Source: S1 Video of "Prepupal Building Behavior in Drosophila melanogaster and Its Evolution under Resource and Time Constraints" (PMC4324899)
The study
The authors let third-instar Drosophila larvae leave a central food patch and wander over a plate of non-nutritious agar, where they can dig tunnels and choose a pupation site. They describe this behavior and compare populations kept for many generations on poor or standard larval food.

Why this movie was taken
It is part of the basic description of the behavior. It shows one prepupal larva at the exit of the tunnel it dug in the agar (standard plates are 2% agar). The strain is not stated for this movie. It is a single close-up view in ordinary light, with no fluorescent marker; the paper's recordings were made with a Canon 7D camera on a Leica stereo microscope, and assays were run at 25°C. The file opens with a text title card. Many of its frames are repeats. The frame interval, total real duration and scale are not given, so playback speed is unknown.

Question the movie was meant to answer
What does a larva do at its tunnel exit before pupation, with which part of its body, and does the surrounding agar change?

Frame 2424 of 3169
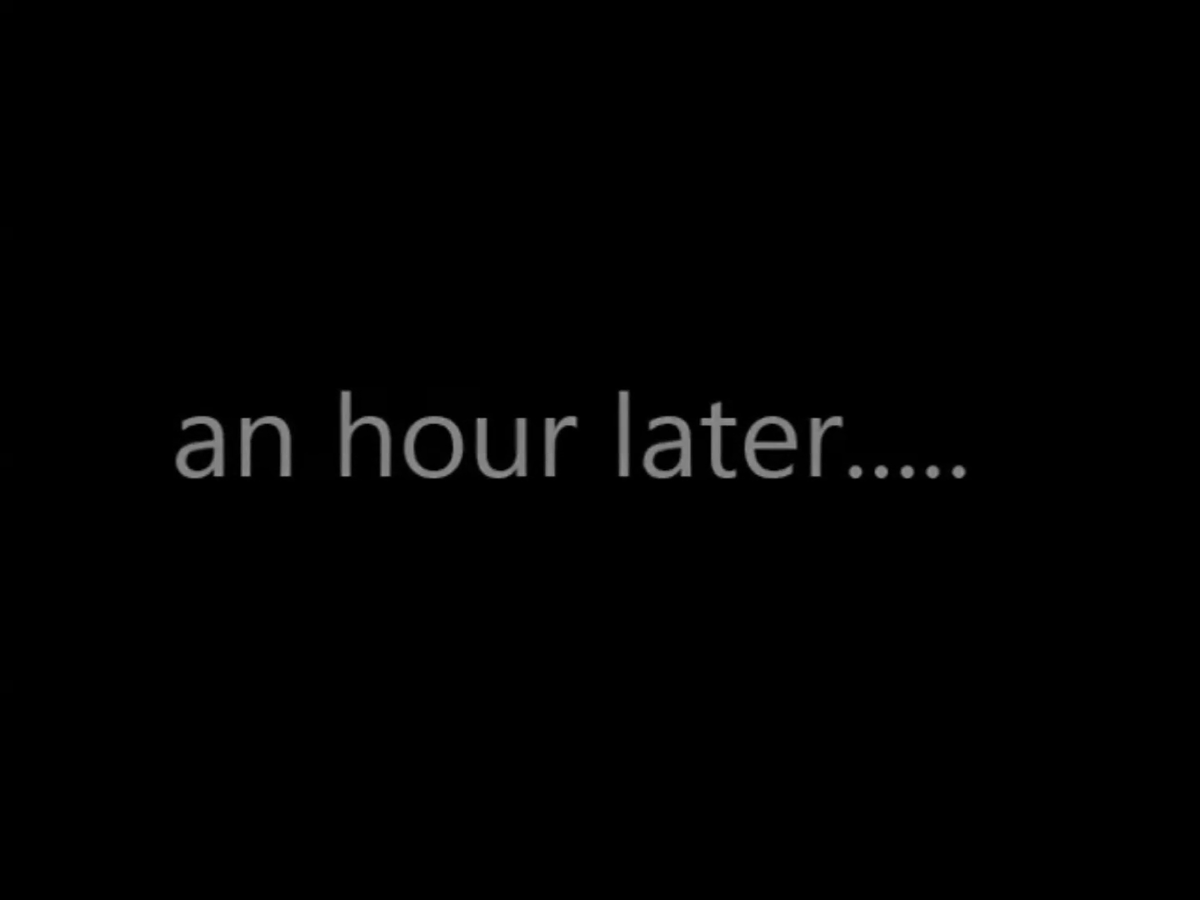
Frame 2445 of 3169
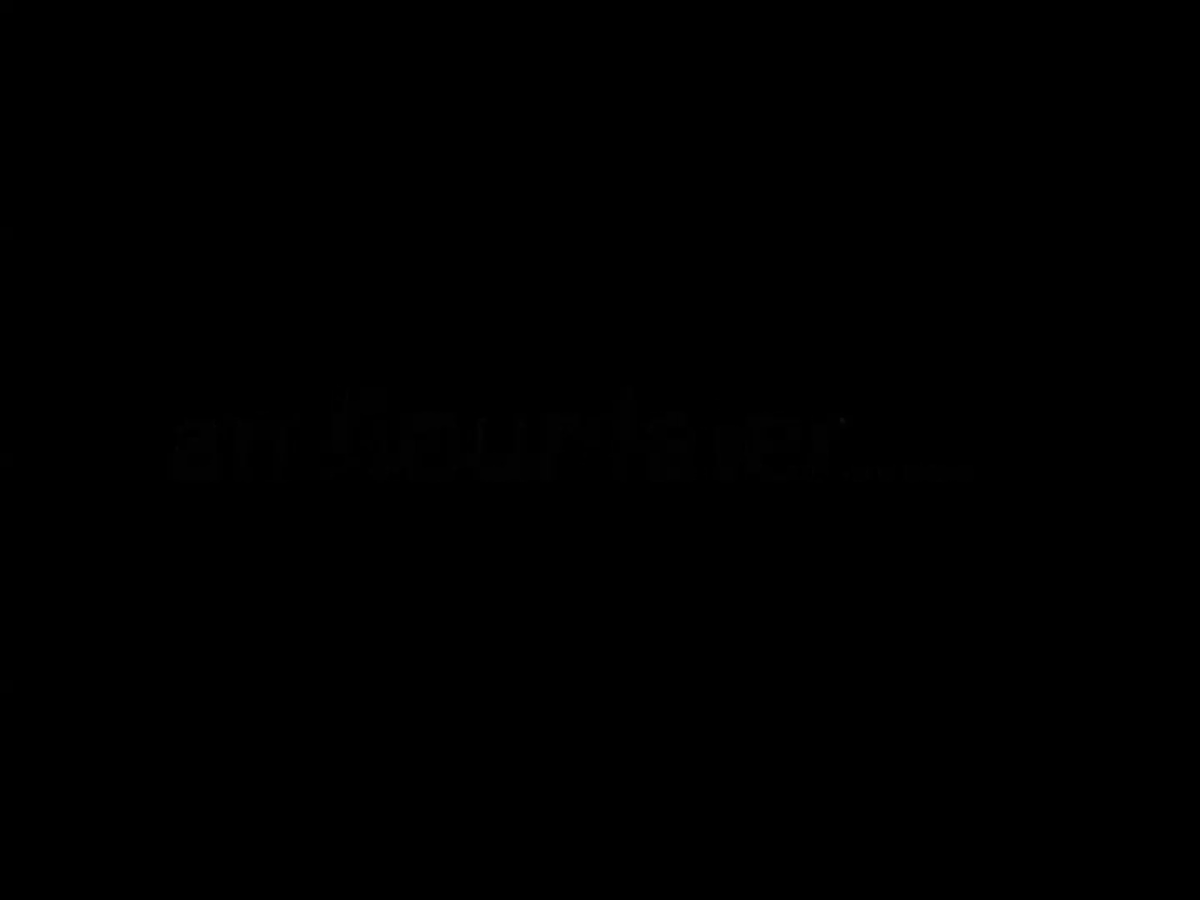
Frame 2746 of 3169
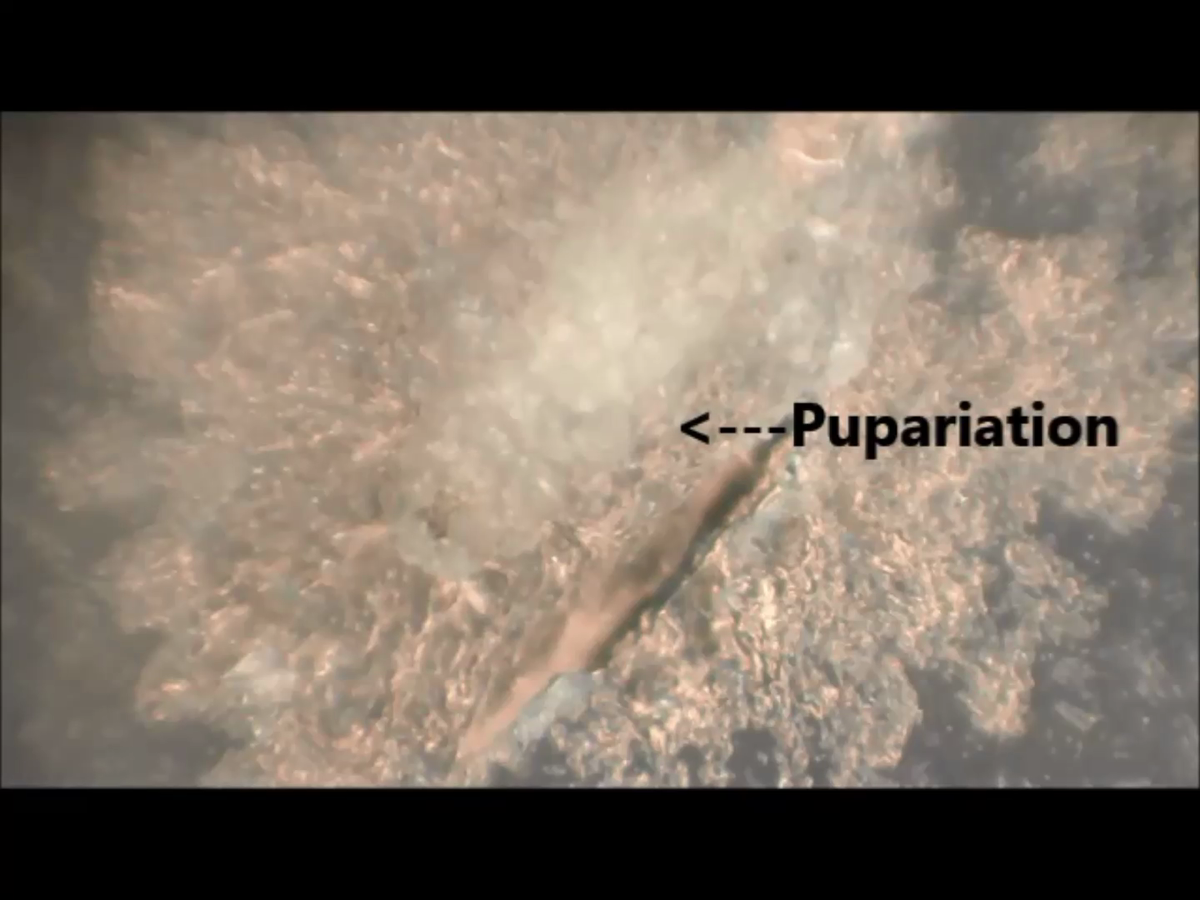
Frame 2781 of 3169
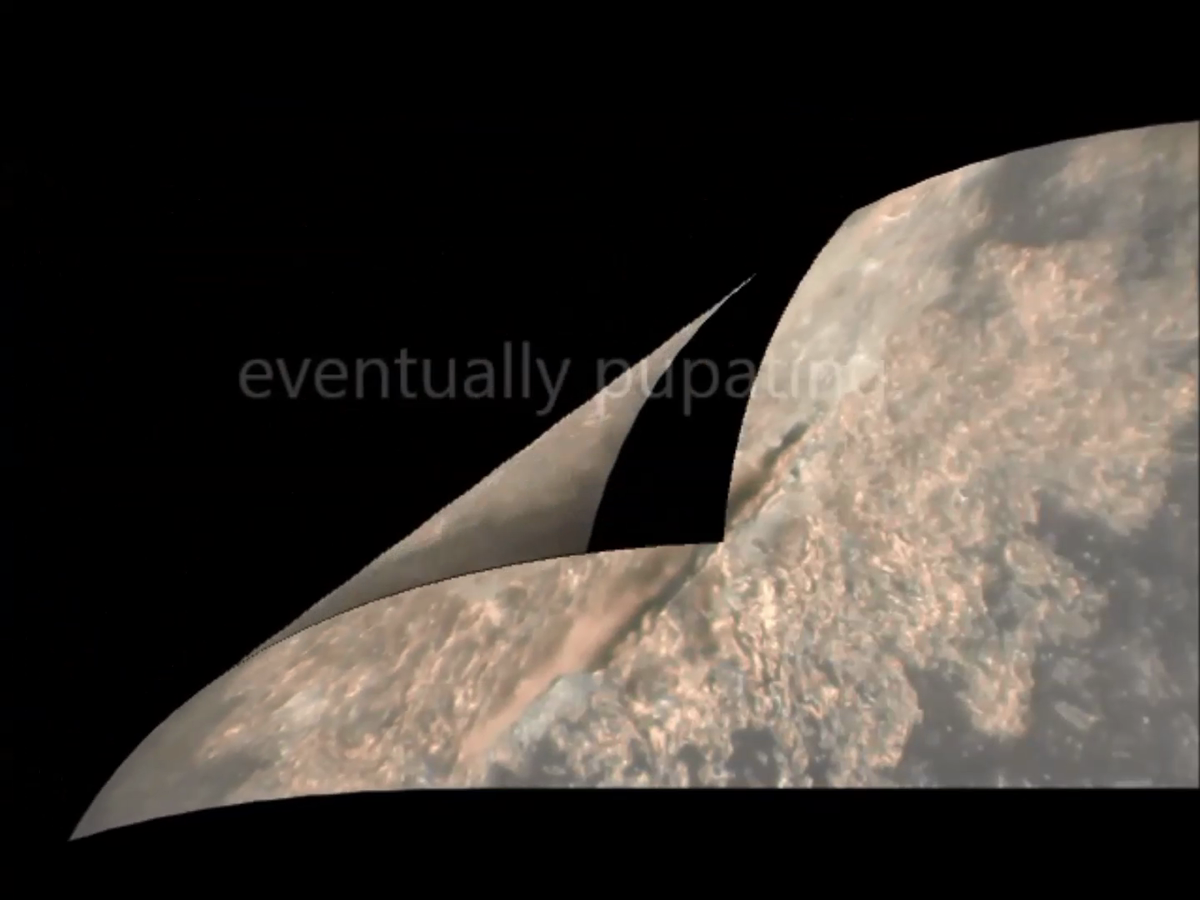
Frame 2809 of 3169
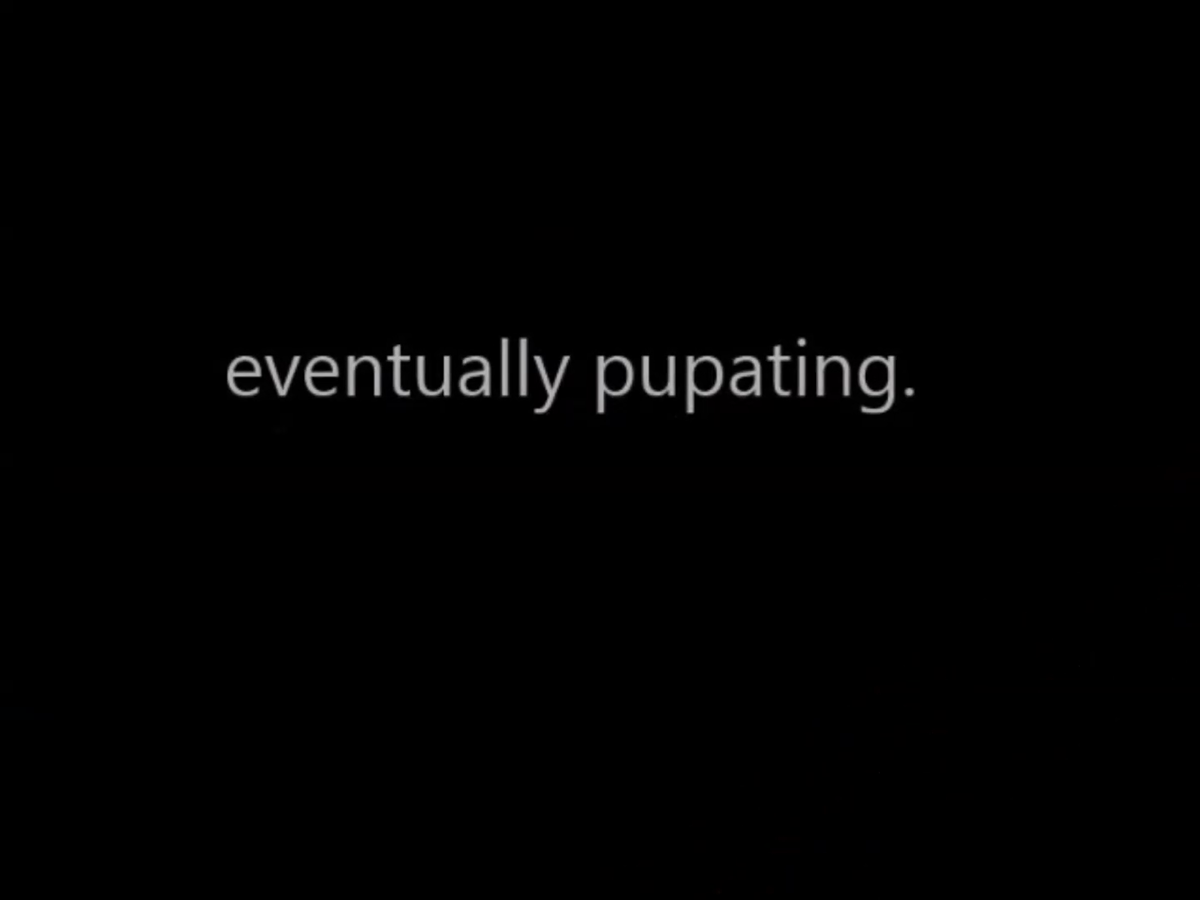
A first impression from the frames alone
Mouthparts keep cycling inside a fixed translucent collar after body reaching has stopped. Seen: the trunk outline hardly changes while the mouthparts draw back and push out about five times over a short distance, with longer pauses, and end protruded. They move inside a lobed, translucent rim that stays put. Established (PMC8184853): locomotion falls before the pupariation motor program, which later retracts the front segments for good. Inference: mouthpart motor output may be switched off later than body-wall locomotion, and this quiet phase may be used to finish a paste collar around the head. The authors' label 'Pupariation' may therefore start before true pupariation. A slowing larva taking a pause between bouts, or one held by stiff paste, would look the same.

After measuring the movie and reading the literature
Fly larva's mouthparts keep working while body rests
Near the start of puparium formation, one fruit-fly larva slides its mouthparts in and out six times while its body barely moves, but the same larva had a similar pause earlier and then stretched out again, and mouth movement in an otherwise still larva at this stage is already described.

A Drosophila larva close to pupariation sits at the mouth of its agar tunnel. After the caption 'an hour later', its mouthparts slide in and out while its body hardly moves. The first reader proposed that mouthpart movement is switched off later than body movement and that this phase finishes a collar around the head.

First, what could not be tested: neither trunk nor mouthparts is filmed to a final stop, there is no glue marker, and this is one larva in one movie. So order of shut-off, cause and purpose are untested.

The movement itself is real. The dark hooks switch between two sites about 65-70 px apart, retracting six times, the last for about 66 frames, and then stay out. The trunk is nearly still. My first measure, image registration, proved unable to see real reaching in the early view, so I replaced it. Smoothed brightness change in the mid trunk is 0.65-0.94 per step in four windows where the larva visibly reaches (three bouts), and 0.43 in the late clip (0.31 in its second part). Slow drift remains, and an apparent trunk shift tied to retraction did not hold up.

The interpretation weakens on a comparison inside the movie. At frames 625-865, before the gap, the same measure was 0.34 while the hooks struck. The larva had been extended at 505-577, stayed withdrawn at 679-889, and was fully out again by about 1021. One clear bout is enough to show that a quiet trunk with active mouthparts need not mean reaching has ended; it does not show that the late clip is the same act. Against equating them, the late strokes are straight and slower: 13 of 41 head steps exceed 15 px against 29-35 of 39-40 earlier, with sideways spread 17 px against 57-162 px.

Bright glints appear outside the rim from about frame 2599. They could be fluid or wet agar and do not follow mouthpart state. What the rim is made of is unknown.

The source paper reports rasping for over an hour and mush that solidifies, but Figs 1 and 2 and S1 Fig do not separate trunk from mouthparts. The caption 'Pupariation' precedes any visible spiracle eversion or tanning, a labelling point. The nearest result, PMC11059401, already describes a larva motionless except in its head, its mouth pulsating back and forth just before pupariation. PMC8184853 places a fall in locomotion about an hour before the pupariation program. Only the agar setting and the straight strokes are left as new. I favour slowing in-place rasping (about 0.5), then glue release (0.2), restraint by paste (0.15), and body contractions (0.1); separate motor shut-off stays at 0.05.

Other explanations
(1) Glue release or its end, about 0.2. For: PMC11059401 describes a larva motionless except in the head whose mouth pulsates back and forth as glue is released; new glints beside the rim. Against: no peristaltic waves or everted spiracles seen; glints do not follow mouthpart state and a wet agar surface also glints. Untested: no glue marker. (2) Contractions that open the pupariation program, about 0.1. For: front end repeatedly out and in. Against: those are vigorous whole-body contractions; mid trunk drifts about 2 px and is not clearly coupled to retraction (p 0.10). (3) Trunk held by stiff paste, about 0.15. For: mush is reported to solidify, and loss of sideways sweeps fits a confined head. Against: the trunk was as quiet earlier and then reached, though the paste may have stiffened since. Untested: no larva without paste. (4) Separate, later shut-off of mouthpart motor output, about 0.05. Untested: no final stop of trunk or mouthparts is filmed.

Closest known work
Nearest: PMC11059401 (opened). Same: mouth pulsating back and forth in a larva otherwise motionless just before pupariation, leaving terraced glue. Differs: solid surfaces and after abdominal peristalsis, which is not seen here. Left as new: only the agar tunnel exit as setting, and the straight two-position strokes in 1 larva, whose stage is unproven. PMC8184853 (opened). Same: locomotion falls before the pupariation program. Differs: arena, muscle calcium; passages read do not follow mouth hooks in the quiet phase. PMC9409817 (opened): review of glue expelled from the mouth. PMC4324899: source, opened.

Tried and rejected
Image registration as the trunk-stillness test: failed on visible reaching at 1009-1249, so withdrawn for the early view; replaced by brightness change and a reach score that do detect reaching. Trunk coupling to retraction: not significant once drift is removed. Glints tied to mouthpart state: no correlation. Single-minimum tracking: fooled by caption text and scratch. Earlier head-step percentages from windows with captions: replaced. Trunk brightness length: saturated. Opening 6-8 px shift: frame drift, background moves too. Rate per minute: not claimed, frame rate unknown. Pupa at 2971-3097: different framing, not shown to be the same animal. A check ran out of memory.

